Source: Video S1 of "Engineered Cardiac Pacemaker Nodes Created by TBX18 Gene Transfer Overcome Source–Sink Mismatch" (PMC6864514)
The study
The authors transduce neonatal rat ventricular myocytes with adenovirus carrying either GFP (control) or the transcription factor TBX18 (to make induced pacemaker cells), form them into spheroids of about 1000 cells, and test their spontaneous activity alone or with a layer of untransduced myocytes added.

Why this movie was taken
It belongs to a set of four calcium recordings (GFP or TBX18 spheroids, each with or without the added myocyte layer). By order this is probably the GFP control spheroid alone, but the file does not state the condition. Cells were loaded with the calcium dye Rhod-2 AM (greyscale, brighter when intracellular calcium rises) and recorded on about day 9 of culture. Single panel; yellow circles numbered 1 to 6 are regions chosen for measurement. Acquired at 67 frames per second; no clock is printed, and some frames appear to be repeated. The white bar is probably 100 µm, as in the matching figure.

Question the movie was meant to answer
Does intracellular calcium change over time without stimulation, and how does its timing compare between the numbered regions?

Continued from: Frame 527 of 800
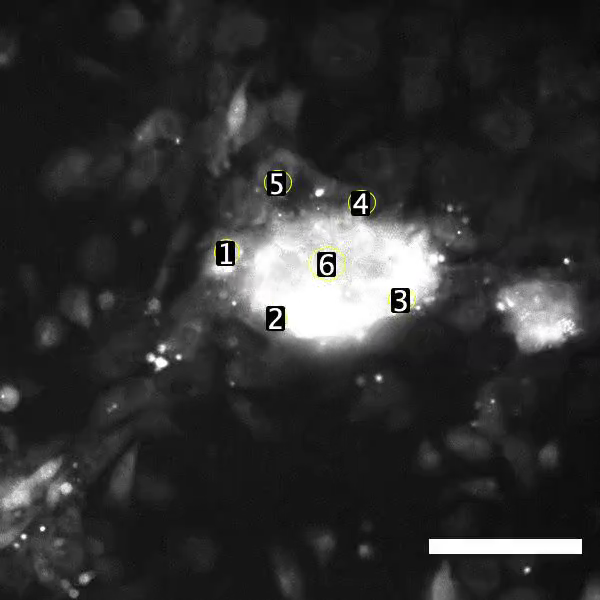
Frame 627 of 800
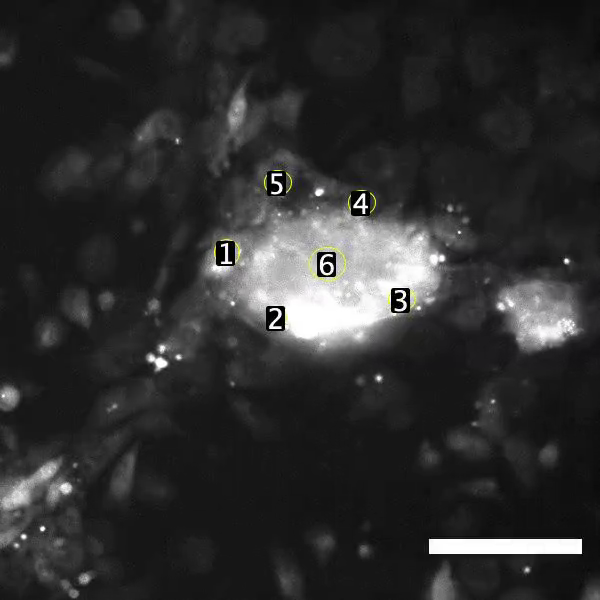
The spheroid's myocytes clear the fifth beat's calcium and return to diastole at the faster rate on the same course as before. Rhod-2 signal in the core (region 6) falls most within about 0.25 to 0.5 s, declines more slowly, and is nearly level by about 1 s (less if frames repeat). SERCA reuptake and exchanger extrusion therefore probably still finish well before the next firing, and the trigger, not recovery of cytosolic calcium, continues to set the pause.

The transient continues to shrink: the neighbouring cluster's peak rise is now more than a quarter below the first beat's, and the spindle-shaped cell's is little more than half of it. The rim beside region 1 still pulls in by about 2.7 µm before relaxing outward, so shortening has not weakened with the dye signal. That mismatch favours a dye or illumination effect over a matching fall in activating calcium, though contraction depends on calcium too loosely to settle it. The cluster returns near its resting level, and the thin margin around region 5 completes a smaller, slower transient.

No sixth beat has begun about 1.5 s after the upstroke. That leaves little room for further shortening below the last 1.6 s interval; a beat very soon would fit a rate that is levelling off, whereas a clearly longer wait would break the trend.

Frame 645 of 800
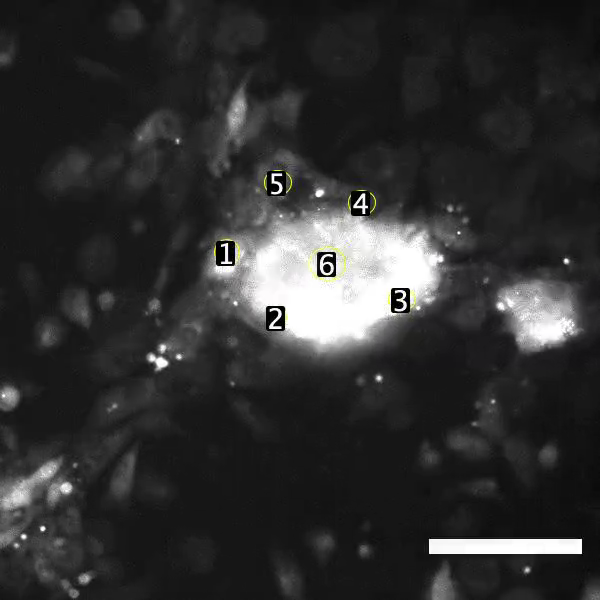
The spheroid fires its sixth spontaneous beat, about 1.7 s after the fifth (less if frames repeat), so the run of shortening intervals ends. The pauses are now about 2.1, 1.9, 1.7, 1.6 and 1.7 s, and the latest lengthening, about 0.12 s, exceeds the few-frame timing uncertainty. Steady acceleration no longer fits; an early speeding-up followed by beat-to-beat variation around 35 to 37 beats per minute fits better. Progressive light stress or warming is therefore a weaker explanation for the rate, and small fluctuations in slow diastolic currents are probably enough.

Rhod-2 signal in the core (region 6) stays flat until the upstroke, then surges within about 45 ms together with regions 1, 2 and 3, again fitting an action potential shared through coupled myocytes. The margin around region 5 begins a smaller, slower rise. The neighbouring cluster is still at rest when the core has made about half its rise, then makes most of its own within the next 30 ms, so the lag from spheroid to cluster persists. A spot between regions 1 and 2 shifts inward as contraction begins.

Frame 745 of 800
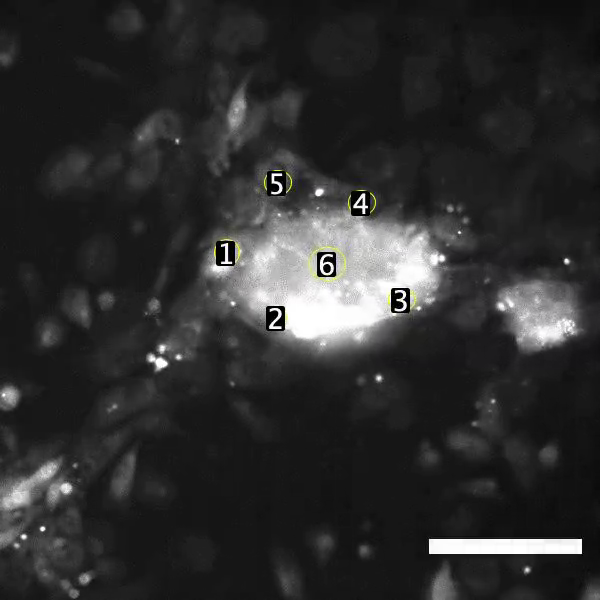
The spheroid's myocytes clear the sixth beat's calcium and return to diastole on the same course as before. Rhod-2 signal in the core (region 6) drops most within about 0.25 to 0.35 s, declines more slowly, and is nearly level by about 1 s (less if frames repeat). Six such recoveries, after pauses of different lengths, suggest that reuptake and extrusion are not what varies between beats; the trigger probably is.

The transient is smaller still even though it followed a slightly longer pause: the neighbouring cluster's peak rise is about a third below the first beat's. A store left short by briefer pauses should have recovered a little here, so progressive change in the dye or cells under illumination fits better. The rim still shortens as far as in the first beat and then relaxes.

The saturated zone between regions 2 and 3 shrinks to a narrower crescent as calcium falls, so cells along its inner border do take part in the beat; the unsaturated edge just outside it also rises and falls, faster than the core. The cluster is dim again, and the margin around region 5 fades slowly after a weak response. No seventh beat has begun about 1.5 s after the upstroke, still shorter than every earlier interval, so this wait cannot separate steady from variable firing.

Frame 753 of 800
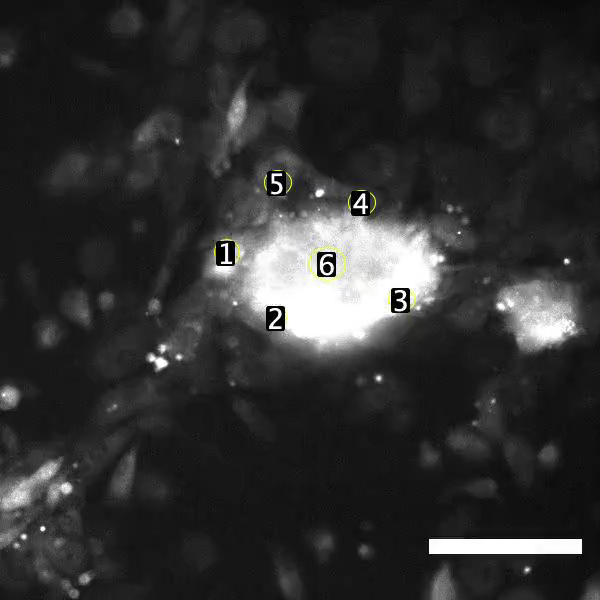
The spheroid fires its seventh spontaneous beat, about 1.6 s after the sixth (less if frames repeat), back near its shortest pause. The pauses are now about 2.1, 1.9, 1.7, 1.6, 1.7 and 1.6 s. This supports an early quickening followed by small variation around 35 to 37 beats per minute, rather than continuous acceleration. The cells that trigger each beat probably reach threshold at slightly different times as their small diastolic currents fluctuate, but Rhod-2 cannot show those currents or locate the cells.

Calcium in the core (region 6) is flat at first, then makes about half its rise within one 30 ms step and most of the rest in the next, along with region 2, as expected if gap junctions share one action potential. Regions 1 and 3 run about one frame behind. The margin around region 5 has barely begun to rise, the slowest of the numbered sites. The neighbouring cluster is still at rest when the core is halfway up and has made about two thirds of its rise 30 ms later, so later activation, not just a smaller response, separates them. A spot between regions 1 and 2 shifts inward as contraction begins.

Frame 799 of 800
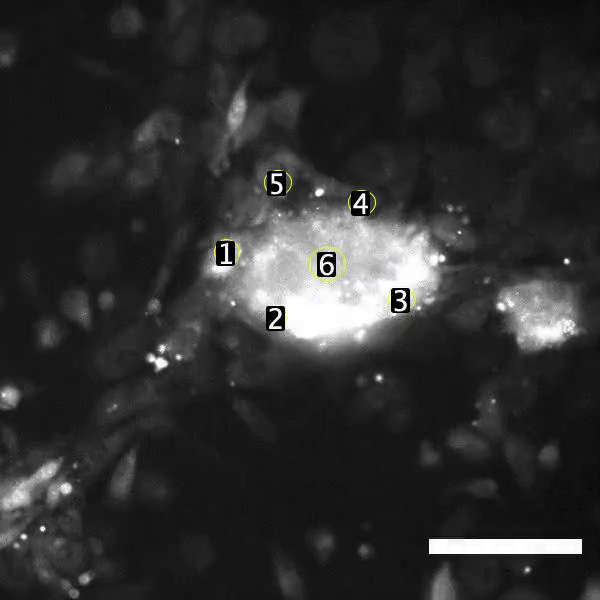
The spheroid's myocytes are clearing the seventh beat's calcium as the recording ends. Rhod-2 signal in the core (region 6) stays high for about 0.1 s, falls most by about 0.4 s and then creeps down (less if frames repeat), the same two-phase recovery as before, but the movie stops before full diastole. The rim between regions 1 and 2 moves farther inward, by about 2.7 µm in all, then eases outward ahead of the calcium signal, consistent with contraction and relaxation. The neighbouring cluster also fades, and the margin around region 5 gives only a weak, slow response.

Taken together, intracellular calcium does change without stimulation: seven transients at about 28 to 37 per minute. All the active tissue begins to rise within about 30 ms, which fits gap-junctional coupling; regions 1 and 3 trail the core and region 2 by roughly 15 ms, region 5 rises slowest, and the cluster follows about 25 ms behind. The transients shrink by about a third from first to last in the cluster while rim shortening does not, so a dye or illumination effect is likelier than failing contraction. This rhythm alone cannot identify the condition: untransformed neonatal myocytes can also self-excite, so it needs comparison with TBX18 spheroids.

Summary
The spheroid behaves as a slow, self-exciting, electrically coupled tissue. In such myocytes, a spontaneous depolarisation opens L-type calcium channels, ryanodine receptors release stored calcium, and SERCA and the sodium-calcium exchanger clear it; these steps are inferred here, because Rhod-2 reports only the calcium. After about 0.4 s at rest, the cells fired seven transients without stimulation, at about 0.5, 2.6, 4.5, 6.2, 7.9, 9.6 and 11.2 s (less if frames repeat). Pauses shortened from about 2.1 to 1.6 s, then varied between 1.6 and 1.7 s, or roughly 28 to 37 beats per minute. In each beat, calcium surged across much of the tissue within 30 to 60 ms, fell most within 0.25 to 0.5 s, and was nearly level by about 1 s when followed that long. The rim pulled in by about 2.6 µm and had mostly relaxed by 0.25 s, while about half the calcium signal remained. Peak rises shrank steadily, by about a third in the neighbouring cluster, and resting signal crept up by about 6% in the core and in distant cells that do not beat. Calcium was nearly level before the next firing, so the trigger, probably slow membrane drift, set the pace. Recording ended at 11.9 s, during the seventh recovery.

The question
The movie clearly shows that intracellular calcium changes without stimulation: compare rest (frames 1, 405) with upstrokes (33, 177, 305, 421, 527, 645, 753). Regions 6 and 2 and the tissue just inside region 4 reach half-rise together; regions 1 and 3 follow by roughly 15 ms in every beat, and the thin margin around region 5 by about 35 ms with a slower climb. Region 4 itself straddles the edge, and its outer side stays quiet. Delays of about 15 ms are near the time resolution, and tissue movement, local saturation and slower upstrokes could mimic them, so the leading site stays unproven. The near-synchrony fits gap-junctional coupling: in a companion recording of another preparation, local cells fired at different times with no shared beat. The rhythm cannot identify the condition, since untransduced neonatal myocytes can also beat.

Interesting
1. The separate cluster fires with the spheroid, about 20 to 30 ms later in all seven beats. In five of them it is still at rest when the spheroid has already risen (frames 31, 175, 303, 643, 751), and its own upstroke is then fast, so dimness alone does not explain the lag. Dim cells may conduct between them; coupled myofibroblasts are known to slow conduction in such cultures (PMC5081362). I am confident of the pairing and fairly confident of the order, but a shared hidden driver remains possible. Faster imaging, cutting the bridge, or blocking gap junctions would test it.

2. The transients shrink while rim shortening does not. Two companion recordings, with irregular pauses of about 1.4 to 3.6 s, also lose about a third to a half of their peak rise in 12 s, so the loss follows recording time more than beating rate. Dye change or light damage is the likeliest cause; smaller release is not excluded. Lower light, a ratiometric dye or caffeine to test the store would help. The early quickening could share this cause or be chance; confidence is low with six intervals.

3. The margin around region 5 and a spindle-shaped cell beyond it fire with the spheroid but rise and fall slowly. Nearby cells stay flat, so scattered light is not the cause. They could be slower myocytes, coupled fibroblasts, or cells holding dye in mitochondria, where Rhod-2 transients are smaller and slower (PMC8818789). I am confident of the response, not its cause. Staining for troponin, vimentin and connexin 43 after imaging, and blocking mitochondrial uptake, would separate these.

